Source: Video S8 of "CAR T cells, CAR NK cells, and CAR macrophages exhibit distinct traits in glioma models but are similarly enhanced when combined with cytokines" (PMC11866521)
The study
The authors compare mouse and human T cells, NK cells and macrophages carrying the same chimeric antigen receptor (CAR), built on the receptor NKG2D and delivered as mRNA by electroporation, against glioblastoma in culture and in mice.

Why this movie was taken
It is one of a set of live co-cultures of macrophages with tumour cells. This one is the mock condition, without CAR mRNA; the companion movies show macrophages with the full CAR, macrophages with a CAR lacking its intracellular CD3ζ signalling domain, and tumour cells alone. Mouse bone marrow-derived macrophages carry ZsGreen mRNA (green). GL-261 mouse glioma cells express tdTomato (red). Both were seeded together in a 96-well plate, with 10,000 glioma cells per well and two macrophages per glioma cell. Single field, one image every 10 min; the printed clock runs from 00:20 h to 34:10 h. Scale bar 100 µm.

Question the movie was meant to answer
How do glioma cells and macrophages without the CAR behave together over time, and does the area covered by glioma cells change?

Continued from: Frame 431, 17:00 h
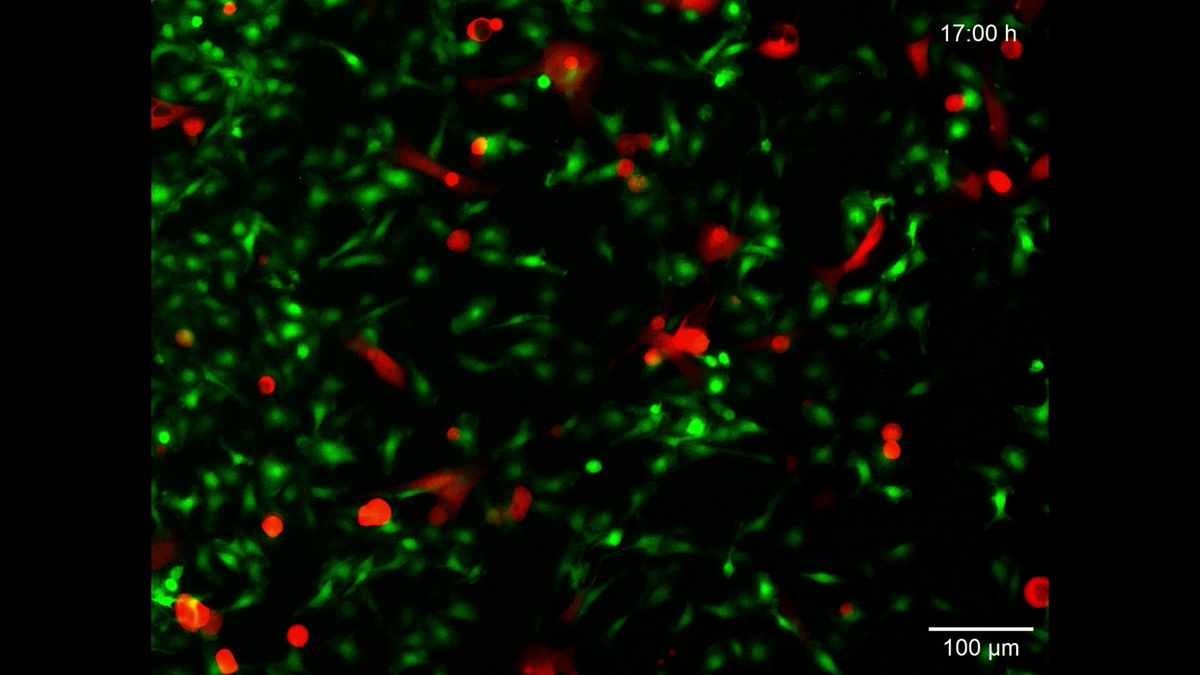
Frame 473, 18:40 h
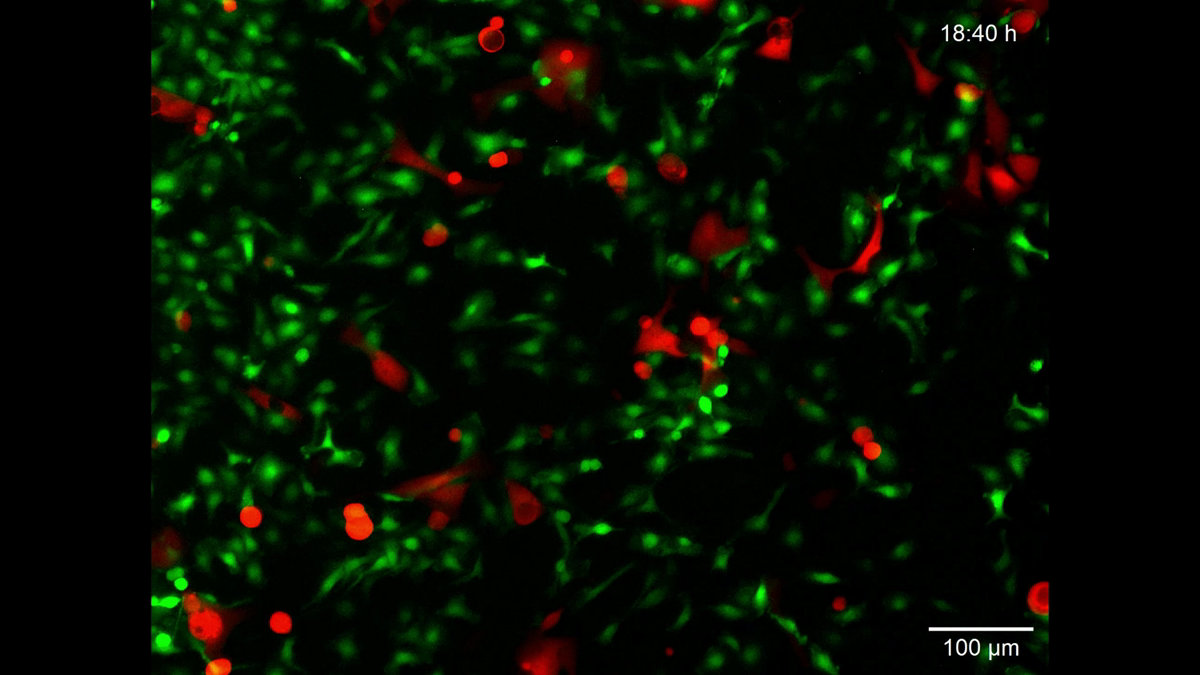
The glioma cells enter their fastest spreading phase so far: their area climbs from about 4.6 to 5.5% of the field in under two hours, and contact with macrophages does not visibly stop it. Left of centre, a round cell that has held a dark, tdTomato-free space for over two hours, probably a vacuole, flattens into a short spindle between 18:00 and 18:20 h with the space still inside. It had probably formed enough adhesions for protrusion to overcome cortical tension, so a vacuolated, rounded cell is not necessarily dying. Right of the lower-left wedge, the cell that had contracted by 17:00 h broadens again without visibly dividing, which favours reversible contraction over mitosis. The upper-right group fans into flat wedges, while the central clump splits into a triangular sheet and a column that a neighbouring glioma cell joins.

Above the central clump, a large and a small round glioma cell close into one oval outline by 17:30 h, so one lies over the other or has begun to enter it. Their ZsGreen overlap is gone by 18:30 h and tdTomato persists, favouring a macrophage stacked on them.

Bright, rounded macrophages press against the column without clearing it. A round glioma cell at the upper right gains overlap from about 18:00 h, so uptake there remains unresolved.

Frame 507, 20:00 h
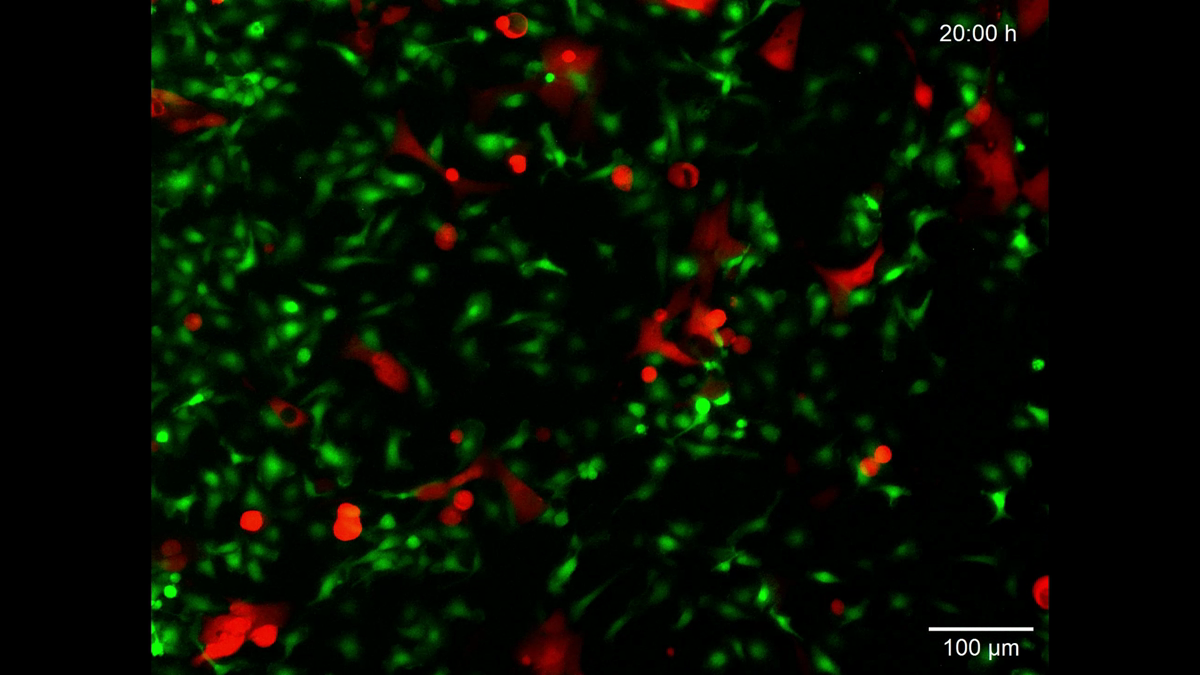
The glioma cells keep gaining ground, to about 5.9% of the field, while reorganising through changing adhesion and contractility. At the upper right, separate wedges join into one broad sheet by about 19:30 h, while a nearby spindle pulls into a teardrop with a thin tail. The spindle further down retracts one arm and becomes triangular, as expected if actomyosin tension outlasts a weak adhesion. The lower-left cluster takes in a neighbouring round cell by 20:00 h and broadens. Beside the lower-left wedge, a spread cell rounds up within ten minutes, by 18:50 h, and stays round and undivided to 20:00 h, so mitotic rounding or detachment both remain possible.

Above the central clump, the oval body formed by two round glioma cells shows a tdTomato-free crescent from 19:40 h, as if a space is opening around one of them.

The upper-right glioma cell sheds most of its ZsGreen overlap by about 19:40 h and remains intact, favouring stacking over uptake. A round pair on the right gains intermittent overlap while both cells persist. Below the central clump, bright macrophages now border a dim, mottled tdTomato-bearing body, possibly dying material being taken up, although a receding glioma process could look similar.

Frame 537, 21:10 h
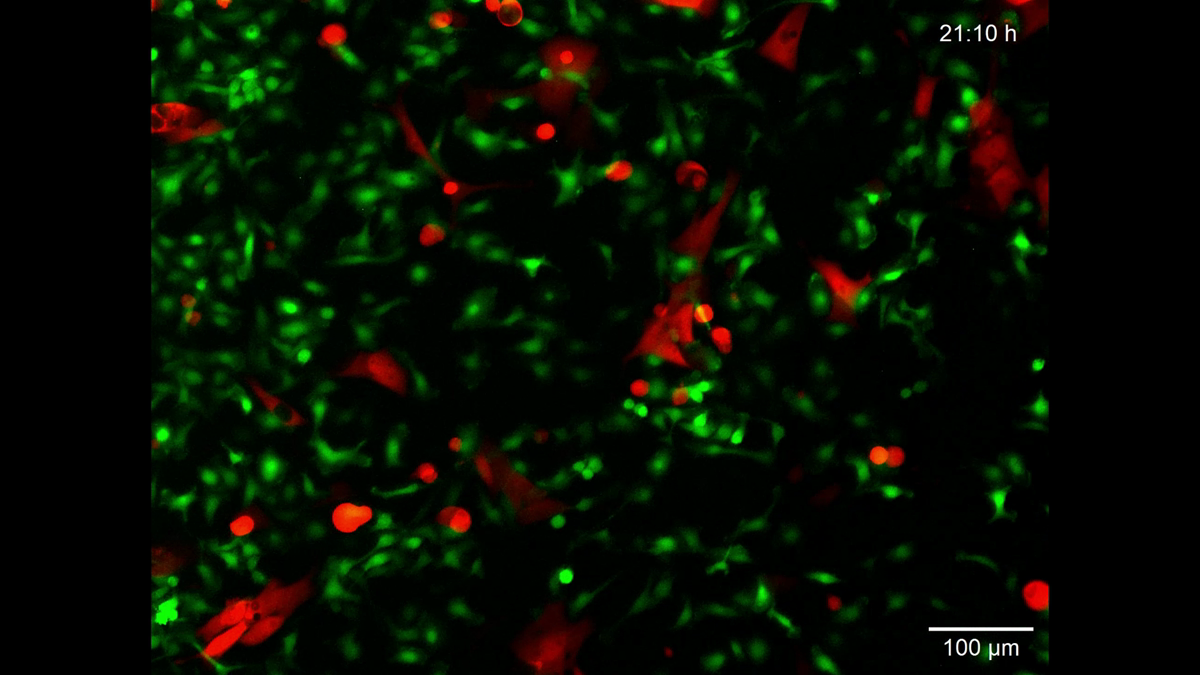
The glioma cells still trade spread shape for rounded shape, but spreading wins and their area reaches about 6.3% of the field. Beside the lower-left wedge, a flattened cell separates from its neighbour by about 20:10 h, turns ragged by 20:40 h and is compact by 21:10 h, as expected if cortical contraction outlasts its adhesions. Just below, the cell that has been round since 18:50 h splits into two blebbing lobes at 20:10 h, then draws back into one body by 21:00 h, partly over a dimmer neighbour. An hour of rounding before the split suggests mitosis with cytokinesis that did not separate the daughters, though simple blebbing remains possible. The vacuolated cell stretches into a spindle, and the lower-left cluster fans into elongated lobes. The central clump closes its gap while its upper sheet narrows to a point, suggesting contraction along one axis.

Above the central clump, the hollow, rounded glioma cell now shows a smaller tdTomato-bright body inside its space from about 20:40 h, as a cell inside a cell would.

Macrophages still clear no spread cell. Near the left edge, a glioma cell about 17 µm across, overlapped by a macrophage since at least 20:10 h, is two bodies of about 12 µm at 21:10 h. Division beneath a macrophage fits the halving, though fragmentation is possible. Below the central clump, a rounded tdTomato-bearing body remains among the macrophages, so clearance there is unproven.

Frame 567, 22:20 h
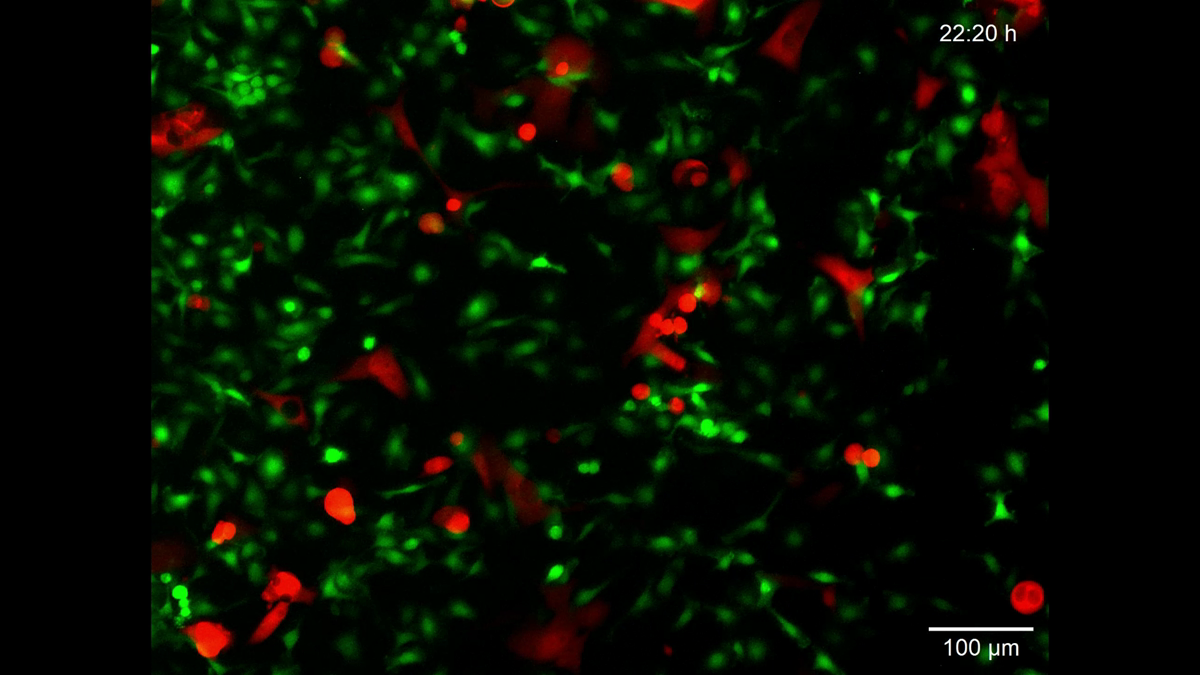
The glioma cells pause: contraction in some places cancels spreading in others, so total area holds near 6.3% of the field. The lower-left cluster stays fanned until about 21:40 h, then splits into a compact mass and a separate spindle, while a third cell rounds and turns knobbly by 22:20 h. Actomyosin tension probably exceeds both adhesion to the plastic and cell-cell adhesion here. The central clump similarly breaks into rounded bodies and a stiff-looking rod, and its pointed upper sheet collapses into a short wedge after 22:00 h. The vacuolated cell shortens around its dark space without dying, and the hollow cell above the central clump still holds its smaller bright body. Above the lower-left cluster, a round glioma cell becomes two-lobed by 21:40 h: division, blebbing or stacked cells separating.

Two macrophages left of centre condense from a spread shape into bright spheres within ten minutes, by 22:10 and 22:20 h, which could be detachment or early death. Others keep contacting round glioma cells, and one near the top left gains intermittent ZsGreen overlap. The small left-edge pair turns ragged at 21:30 h, is one bright body again by 21:40 h and loses its overlap, so fragmentation with uptake looks unlikely. The body below the central clump is also still round and tdTomato-bright, so clearance there looks unlikely.

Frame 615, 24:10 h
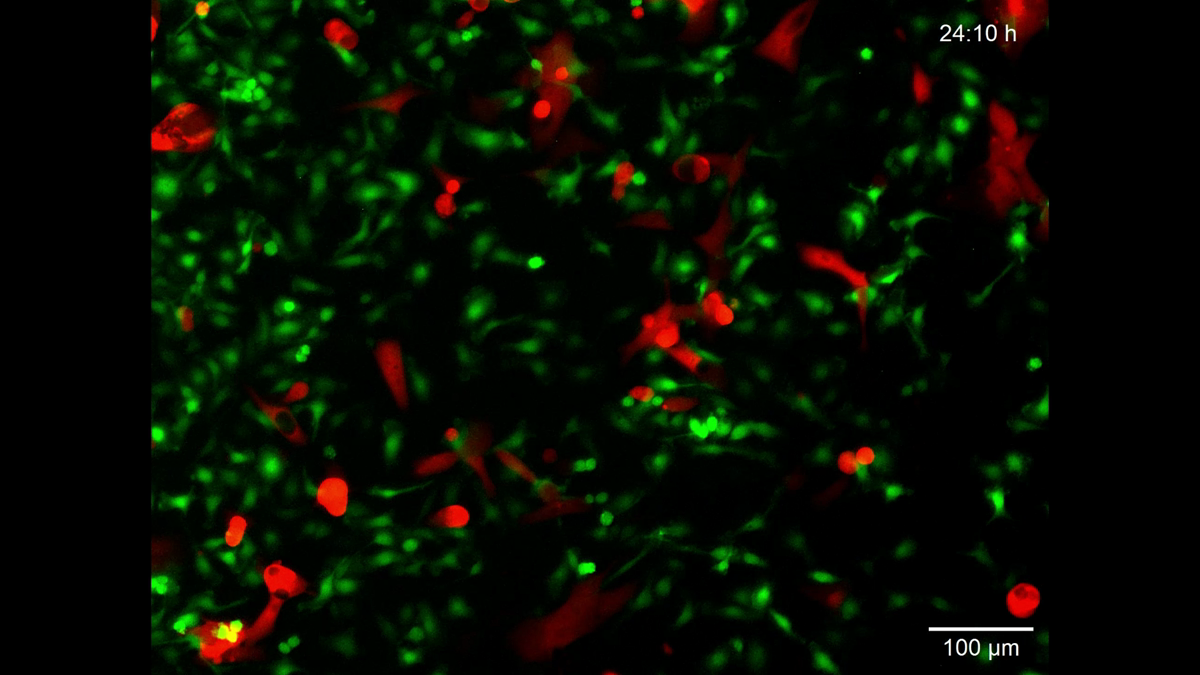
The glioma cells shift back from contraction to re-anchoring and polarising, and their area rises again, to about 6.7% of the field. The central clump's rounded bodies regroup by 22:30 h, and the mass beneath them then extends into a star with pointed tips, probably as new integrin adhesions resist actomyosin tension. The lower-left wedge narrows into a tapered rod by 23:50 h, while the lobed sheet at the lower margin lengthens along one axis. A long upper-left spindle retracts its thin process by 22:50 h and becomes a short triangle.

The two macrophages that had condensed left of centre now die: one becomes two-lobed at 22:40 h and dim specks by 22:50 h, the other blebs at 23:00 h and is gone by 23:10 h. The glioma wedge beside the second is unchanged.

In the lower-left corner, rounded, bright macrophages gather at a compact glioma mass by 22:50 h and overlap it from 23:10 h. The mass stays tdTomato-bright, spreads with ragged edges and rejoins its neighbouring spindle, so macrophages lying on top fit better than engulfment, though nibbling is possible. ZsGreen overlap on the central clump fades by 23:50 h, leaving intact cells. Below it, one round glioma body flattens by 24:10 h, so my earlier suggestion that material there was dying probably does not apply to it.

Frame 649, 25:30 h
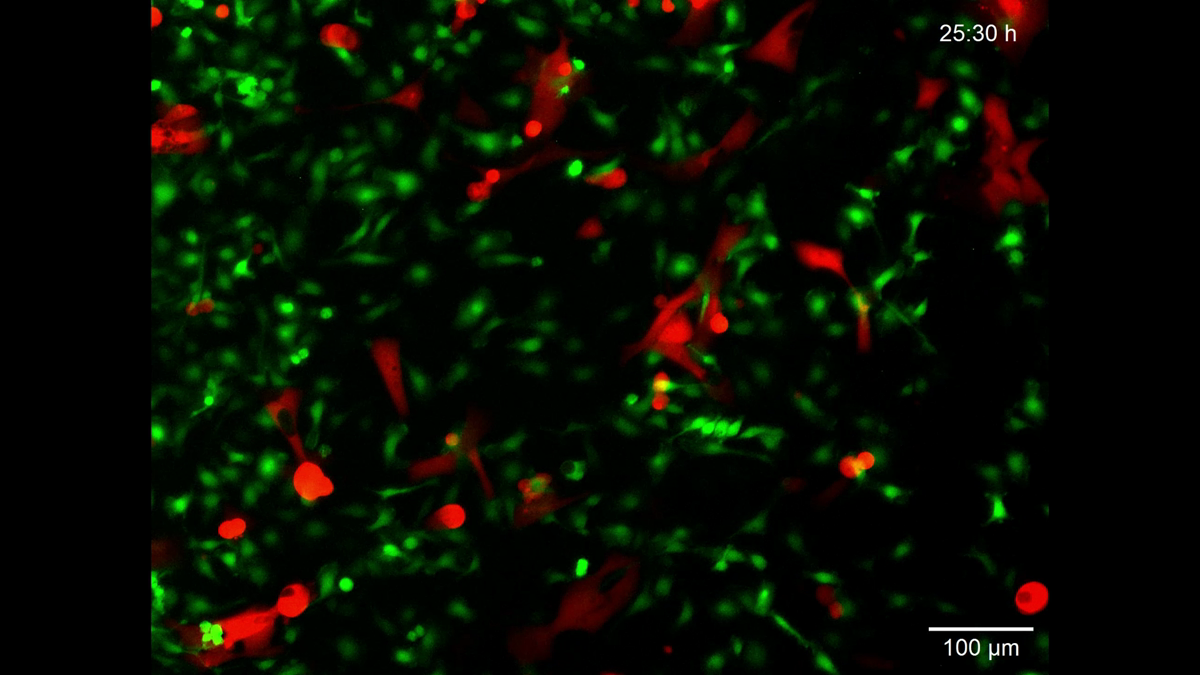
The glioma cells are re-anchoring and making long bridges between neighbours, and their area grows to about 7.2% of the field. Left of centre, a small round cell becomes two-lobed by 24:20 h and appears to join the vacuolated cell by 24:50 h, which then extends a process to a large, lobed neighbour by 25:30 h. Adhesion and actin protrusion probably drive this; fusion is unproven. In the upper centre, the hollow round cell dims and flattens between 24:20 and 24:50 h with the smaller tdTomato-bright body still beside its space. Its outer cell is therefore viable. The crescent shape and inner body resemble entosis, in which one tumour cell enters another and can survive for many hours (PMC10907354), but overlying cells would look similar. The central clump stretches into a strut, while the lower-margin sheet forks by 25:00 h and its arms enclose a gap by 25:30 h.

Macrophages on the lower-left mass stay round and distinct as their overlap fades, favouring stacking. Below the central clump, the flattened body noted at 24:10 h becomes part of a round pair with ZsGreen overlap, so its spreading was temporary. Lower down, an elongated glioma cell rounds up and joins a mottled group contacting a macrophage, where uptake or stacking remains possible.

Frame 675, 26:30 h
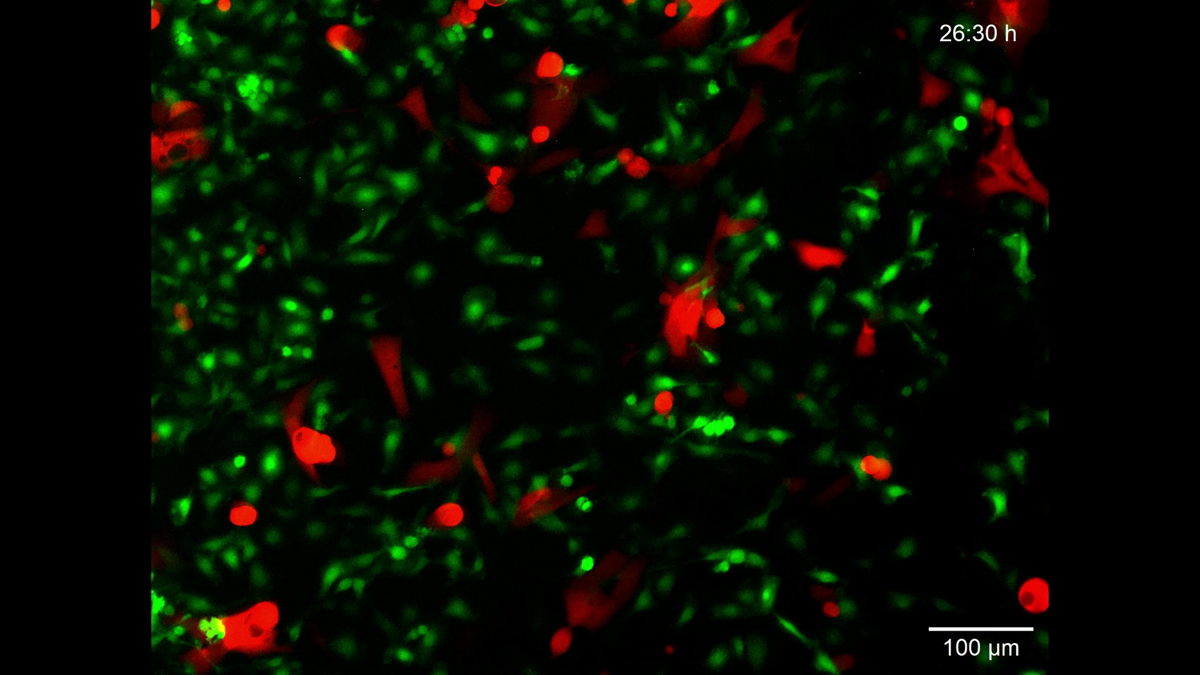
The glioma cells swing back into a largely contractile phase, and their area falls locally. The central clump keeps its star of struts until about 25:50 h, then draws in and is a bright, ridged block by 26:30 h, as expected if actomyosin tension outlasts its peripheral adhesions. To its right, the thin link between two glioma cells is lost by 25:40 h, and both shorten. The upper-right sheet pulls into a triangle with rounded cells at its top, and the lower-left spindle and round cell close into one mass. Left of centre, the bridge shortens abruptly by 26:20 h, bringing the lobed cell onto its vacuolated partner; both remain distinguishable, so fusion looks less likely.

At the lower margin, a small rounded cell stands out at the sheet's tip by 26:30 h, perhaps rounding off or separating.

Macrophages still clear no spread cell. The mottled group flattens into a wedge, favouring viable cells with macrophages stacked on them. Below the central clump, the upper, ZsGreen-overlapping body of the pair is no longer distinct at 26:30 h; uptake or movement behind its partner could explain this.

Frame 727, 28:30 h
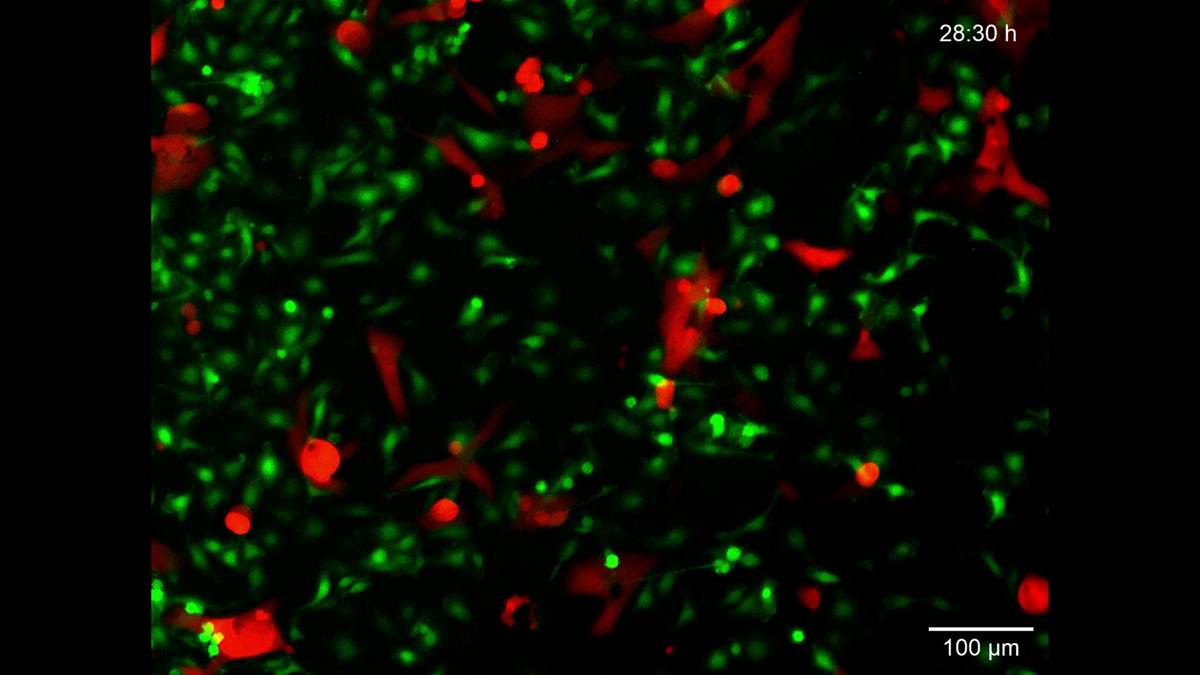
The glioma cells re-spread quickly, area rising from about 6.9 to 7.9% of the field, alongside detachment and migration of individuals. The central clump's upper cell rounds up on a thinning tether from 27:30 h, and by 28:30 h the tether has withdrawn and a round cell sits apart, as if cortical tension broke the link. A small glioma cell left of it elongates, then shortens about 50 µm nearer the clump, fitting protrusion followed by rear retraction. Above, a round pair flattens and bridges to neighbours.

At the lower margin, the rounded cell is clear of the sheet by 26:40 h, stays smooth for about an hour, turns irregular by 27:50 h and is a ragged ring by 28:20 to 28:30 h. It keeps most of its tdTomato, so violent blebbing or a failing mitosis fits as well as early apoptosis, and no macrophage is visibly wrapped around it. The mottled group retracts into small lobes beside macrophages, so my viability reading there is less secure.

Left of centre, the lobed cell becomes one smooth sphere while a dim, flattened cell stays distinct beside it, so stacking or plain rounding is likelier than fusion. Below the central clump, a glioma cell's ZsGreen cap comes and goes while it stays bright, favouring contact over uptake.

